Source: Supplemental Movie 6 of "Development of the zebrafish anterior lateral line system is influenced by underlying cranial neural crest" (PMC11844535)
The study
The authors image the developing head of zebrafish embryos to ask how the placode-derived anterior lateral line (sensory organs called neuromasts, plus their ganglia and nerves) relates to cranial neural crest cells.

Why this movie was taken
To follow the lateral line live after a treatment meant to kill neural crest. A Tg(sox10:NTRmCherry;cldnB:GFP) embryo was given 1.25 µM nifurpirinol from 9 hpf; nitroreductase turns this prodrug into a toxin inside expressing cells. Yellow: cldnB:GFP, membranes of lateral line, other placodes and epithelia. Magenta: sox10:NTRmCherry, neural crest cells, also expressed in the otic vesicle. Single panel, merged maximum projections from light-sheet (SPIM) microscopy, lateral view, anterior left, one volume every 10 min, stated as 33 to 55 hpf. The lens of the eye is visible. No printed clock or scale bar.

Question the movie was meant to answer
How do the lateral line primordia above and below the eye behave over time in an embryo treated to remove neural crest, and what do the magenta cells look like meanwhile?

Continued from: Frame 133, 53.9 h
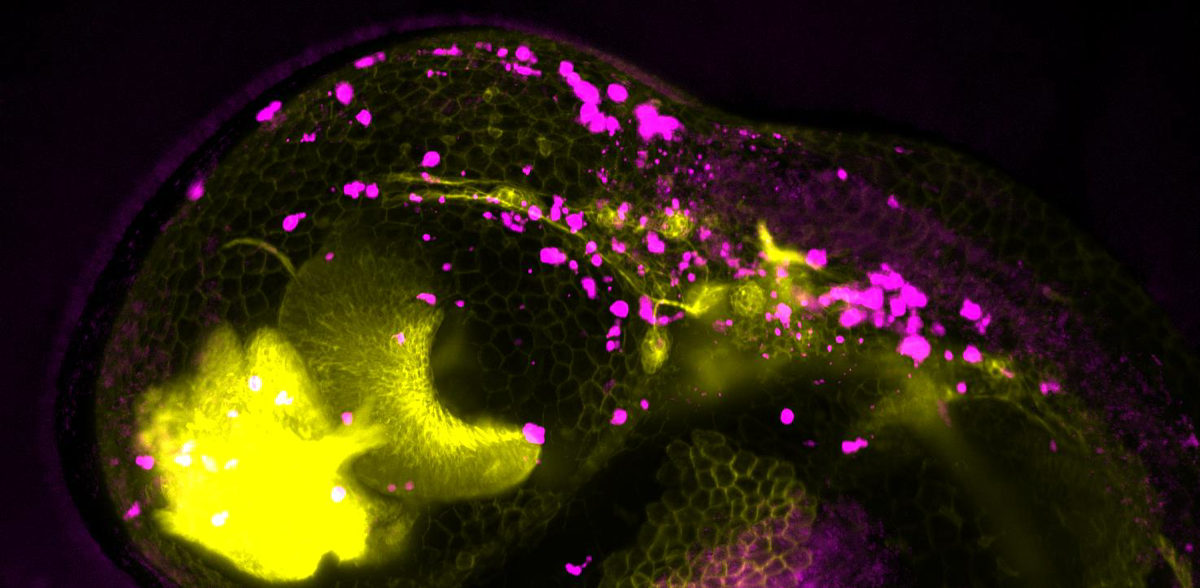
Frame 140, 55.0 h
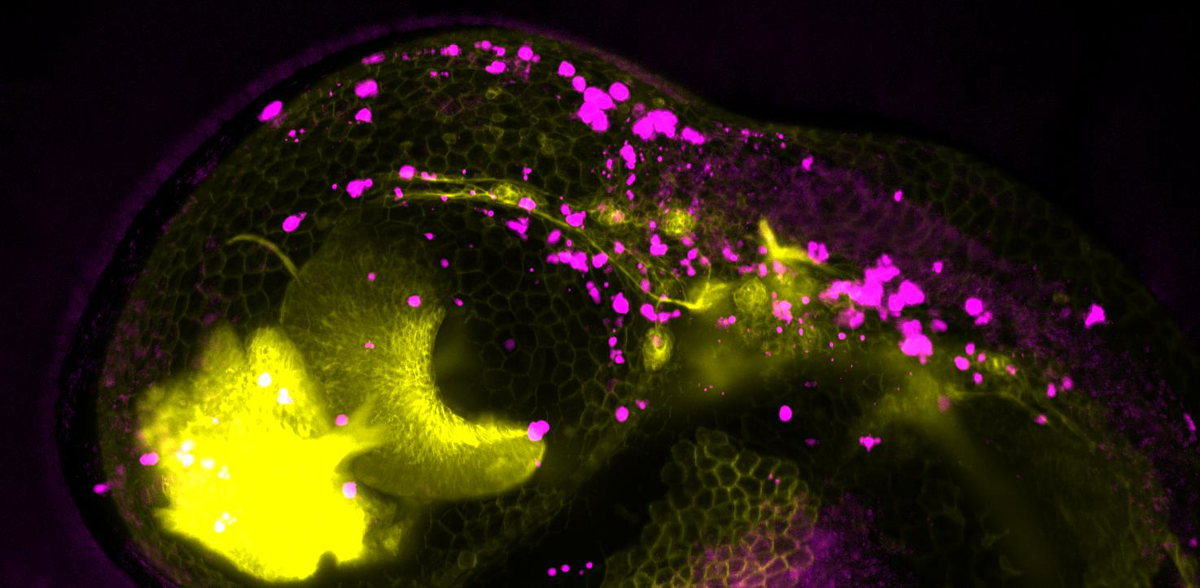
The placodal tissue ends the movie in a settled state, while crest remnants are still being moved around it. The supraorbital strands gain almost no ground, their compact swelling and the rosettes nearer the ear hold position, and the lower cluster shows no infraorbital advance. This fits neuromasts maturing in place, with a lasting infraorbital deficit that may reflect crest loss or direct drug damage.

The mCherry bodies move individually. One above the front of the supraorbital train drops onto its upper strand by about 54.2 h, then stays there, perhaps because its carrier pauses against the placodal cells. Behind the eye, several bodies draw together below the train by 54.5 h. At about 54.7 h a body comes away from the underside of the hindbrain clumps, and by the end elongated bodies line up between these clumps and the rosettes. The clumps themselves rearrange, the front one gathering while the rear one stretches tailward. Below the head, a beaded body separates into a row of fragments. Phagocytes carrying debris remain likeliest; some elongated bodies could be surviving sox10 cells, but no crest streams re-form.

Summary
The anterior lateral line arises from cranial placodes, whose primordia extend around the eye and form neuromasts linked to the ganglion between eye and ear. Crest normally migrates through this territory. Here nitroreductase activates nifurpirinol inside sox10 cells, and at 33 h mCherry already marks scattered round bodies instead of streams. Until about 35 h the remains mainly gather into larger bodies; then they dwindle, and by 55 h both their number and total area have roughly halved, probably because phagocytes clear debris. Bodies keep moving, clumping and splitting, but no streams return.

The cldnB:GFP placodal tissue survives. From about 36 h it forks behind the eye into two probable primordia, and by 39.6 h rosettes stand in front of the ear and above it. The lower primordium rounds into a stalked rosette by about 43.8 h and stays there. The upper one condenses near 41 h, then from about 45.5 h sends two strands forward along the eye's upper rim. Their fronts advance until about 50 h, leaving the former tip behind as a swelling, probably a proneuromast.

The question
The movie answers this largely. The probable supraorbital primordium condenses, extends above the eye and settles (41.9, 47.6 and 53.3 h), so extension proceeds without visible crest streams. The probable infraorbital primordium forms a cluster behind the eye but makes no advance beneath it (39.6 to 55.0 h). Meanwhile the mCherry signal appears as rounded or irregular bodies and fragments, consistent with dying cells and debris, much of it probably carried by phagocytes.

The study's untreated embryo gives a comparison. There crest fills the arches, the infraorbital primordium already runs beneath the eye by 33 h and later forms a neuromast there, and the supraorbital front passes the same points along the eye about 8 h earlier, at a similar pace. Supraorbital departure therefore looks late rather than slow, and infraorbital extension is missing. With one embryo each and possible staging differences, this is provisional, and crest loss cannot be separated from drug damage.

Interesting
1. The upper and lower primordia behave differently: one leaves late, the other stays put. Infraorbital migration may depend more on crest, or this primordium may be more sensitive to the drug. The difference is clear in this embryo, its cause unknown. Test it with drug-only and genetically crest-deficient embryos, tracking both primordia.

2. The ear looks reduced. The ring near the ear becomes a bright peaked mass, beneath which a small round epithelium persists, less than half as long, relative to the eye, as the untreated otic vesicle. Because sox10 also drives nitroreductase there, the ear was probably damaged directly, which could disturb neighbouring placodal tissue independently of crest. Confidence is moderate, since the projection overlaps tissues. Test with otic markers, death staining and crest-restricted ablation.

3. Some mCherry bodies remain bright and mobile for some 20 hours. Macrophages may carry undigested debris, or a few sox10 cells may survive. Carriage by phagocytes is likely but unproven. Test with an mpeg1 macrophage reporter, a sox10 nuclear marker and macrophage depletion, asking whether body movement stops.

